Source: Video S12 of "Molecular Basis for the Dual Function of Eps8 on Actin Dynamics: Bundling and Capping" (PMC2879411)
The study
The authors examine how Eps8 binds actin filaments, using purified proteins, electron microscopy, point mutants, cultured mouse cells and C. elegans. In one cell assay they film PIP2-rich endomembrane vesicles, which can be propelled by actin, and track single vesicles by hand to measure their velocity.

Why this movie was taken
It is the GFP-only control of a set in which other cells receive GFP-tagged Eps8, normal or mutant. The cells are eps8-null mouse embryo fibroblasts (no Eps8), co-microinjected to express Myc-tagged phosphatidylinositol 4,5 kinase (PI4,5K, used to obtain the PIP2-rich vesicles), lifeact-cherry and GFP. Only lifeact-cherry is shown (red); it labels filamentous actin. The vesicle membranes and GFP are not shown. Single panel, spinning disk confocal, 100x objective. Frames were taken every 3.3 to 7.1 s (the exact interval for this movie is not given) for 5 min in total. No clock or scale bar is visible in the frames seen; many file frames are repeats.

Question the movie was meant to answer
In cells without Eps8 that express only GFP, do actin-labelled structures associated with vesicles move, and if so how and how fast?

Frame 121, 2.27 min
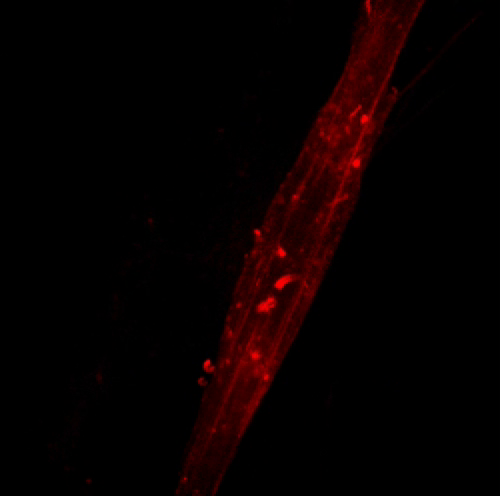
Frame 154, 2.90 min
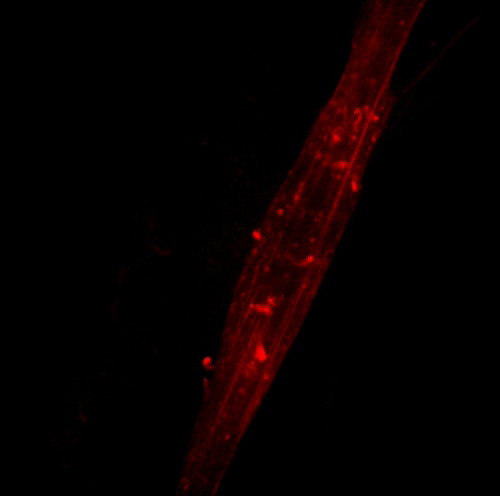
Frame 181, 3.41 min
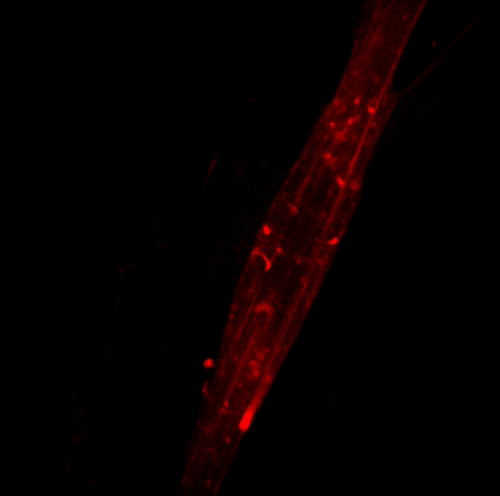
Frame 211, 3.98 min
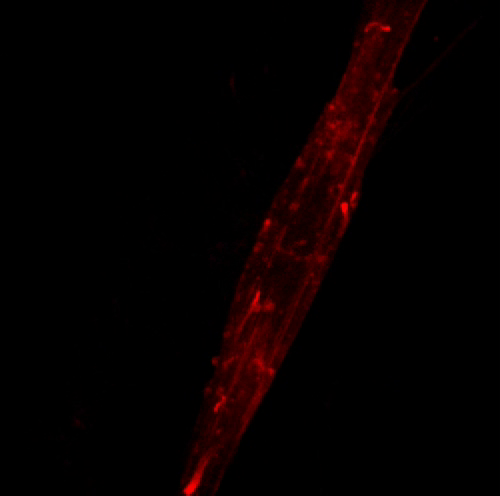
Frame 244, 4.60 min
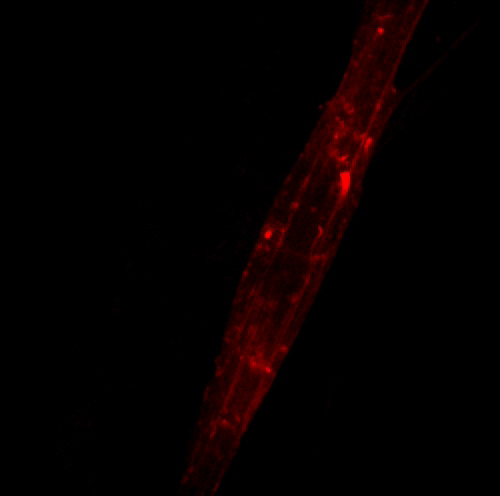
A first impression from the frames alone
A dim streak beyond the near margin makes a long run, possibly a comet in a barely labelled neighbouring cell. The notes treat only one cell. In the sampled frames a faint short streak first stands out beyond the near margin at about 2.90-2.99 min. It lies progressively further toward the upper end at 3.12, 3.28, 3.41, 3.56, 3.84, 3.98 and 4.13 min, with no obvious stall or reversal. This would be one of the longest and straightest runs in the movie, at roughly two lower-body widths per minute by eye. The dim speckle there at the start suggests a second, flatter or weakly expressing cell. If so, actin-driven motility occurs at low lifeact-cherry level, and a flatter cell with few visible cables may allow straighter runs. That bears on whether cable crowding or probe level shapes the stop-and-turn motion in the bright cell. Linking one streak across frames is my inference; drifting debris or a motile fragment under the cell is possible.

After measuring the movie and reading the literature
Lone actin comet in a dim neighbouring cell
A faint streak beside the filmed cell is a moving, comet-shaped actin structure, seen once, that crosses what looks like a second, barely labelled cell for one to one and a half minutes, and this one case gives no ground for saying that such comets run differently in dim cells.

The untested part comes first: with only the actin channel, neither the vesicle at the front, nor the dose this cell received, nor the boundary between the two cells can be tested. All statements concern one comet in one dim cell.

Cells given extra PI4,5-kinase make PIP2-rich vesicles that ride on actin comets. The first reader noticed a dim streak outside the obvious cell and wondered whether a barely labelled neighbour held a comet. It very probably does.

From frame 151 to 193 the streak is one moving object. Automatic linking follows it for 133 px, and 0 of 300 time-shuffled controls reach that length (largest 76). From 199 to 229 it probably continues, but two dim gaps are bridged with guide points, and a different vesicle there is possible. It looks like a comet: brighter toward the front in 21 of 24 usable frames, axis within 10 degrees of heading in 16 of 24, with a tail that stays on the path and fades over about three frames. The misaligned frames fall at the start, end and turns. The first frames show a spindle-shaped area with a nucleus-like gap, a tenth as bright as the main cell, and the track lies within it. A ghost of the bright comet moving then is excluded.

The description needs correction. The path is not straight overall; it swings sharply twice, dimming each time. Loss of focus is the simplest cause, but that is inferred.

The wider inference is not supported. Net/path is 0.90 for frames 151-193 and 0.96 at best, and two bright-cell comets match it (0.96, 0.86-0.91). Speed is unresolved: 10.6 px per frame exceeds all 17 automatically tracked bright-cell runs, yet a thin bright comet tracked by guide points reaches 12.4. The faster tail fading is mostly, not exactly, reproduced by clipping to black.

Repetition is nearly untestable. Only S9 has a labelled neighbour, of a different, cable-rich kind. It shows no comparable comet at moderate thresholds; at the lowest threshold there are short tracks that I could not tell from flicker.

The paper does not mention this cell. Figure S7 shows it as faint speckle in a thumbnail; figures 7 and S8 show other assays. The source assay itself is the nearest known result, and kinase-induced comets are established.

Verdict: a real, correctly guessed object and an ordinary comet. Its use is small: the control field contains a second cell with actin motility.

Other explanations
1. Optical ghost of the large bright comet: about 0.02. Heading difference ranges 106-242 degrees, best rotation or reflection fit leaves 10-12 px rms. A free affine fit leaves 7.8 px, since both move steadily; it is not a good fit either.
2. Debris or drifting fragment under the cell: about 0.05. Against: axis follows heading in most frames, tail stays and fades.
3. Unrelated flickers: below 0.01 for 151-193 (0 of 300 shuffles). A different vesicle after 199: about 0.2.
4. Thin lamella of the bright cell, not a second cell: about 0.15. Against: about tenfold dimmer, nucleus-like gap.
5. Spontaneous comet in a cell not given the kinase: about 0.2; cannot be separated from weak injection.

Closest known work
Nearest: PMC2879411 (source, opened): same assay, cells and kind of comet. What is left as new is only that a dim neighbour in this control field also holds one.
PMC3236215 (opened): cites PIP5K-induced comets as established; measures Listeria, no probe-level comparison.
PMC2921345 (opened): vesicles with actin comets after Toca-1/N-WASP expression, about 60 nm/s; other trigger. It lists Rozelle et al. 2000 on PIP2-driven vesicles (not opened).
PMC1274305 (opened): Eps8/Abi1, no mention of comets or vesicles found.
PMC4358339 (abstract opening only): endocytic comets in OCRL-deficient fibroblasts without added kinase.
PMC11599240, PMC8576398 (abstract openings only): excess Lifeact disturbs muscle and heart actin; not comets.

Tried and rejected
Ghost: rejected. Chance linking: rejected for 151-193. Straighter in dim cell: not supported. Faster in dim cell: unresolved; automatic tracks favour it (10.6 against a maximum of 9.4, n = 17), the guided thin comet contradicts it (12.4).
Other movers in the dim cell: the second-longest tracks (58 px at ratio 0.85, 52 px at 0.86) do not exceed the shuffled maximum of 76 px, so no second comet is shown; faint ones may be clipped.
S9 neighbour: above 30 levels none, above 15 two tracks (24 and 13 px). Against a clean negative: at 7 levels 43 tracks, the longest 74 px, two of 49 and 44 px with ratios 0.82 and 0.90; not told apart from flicker, as no shuffle was run there.
First tracker lost the streak at 196; later positions rest partly on guide points.

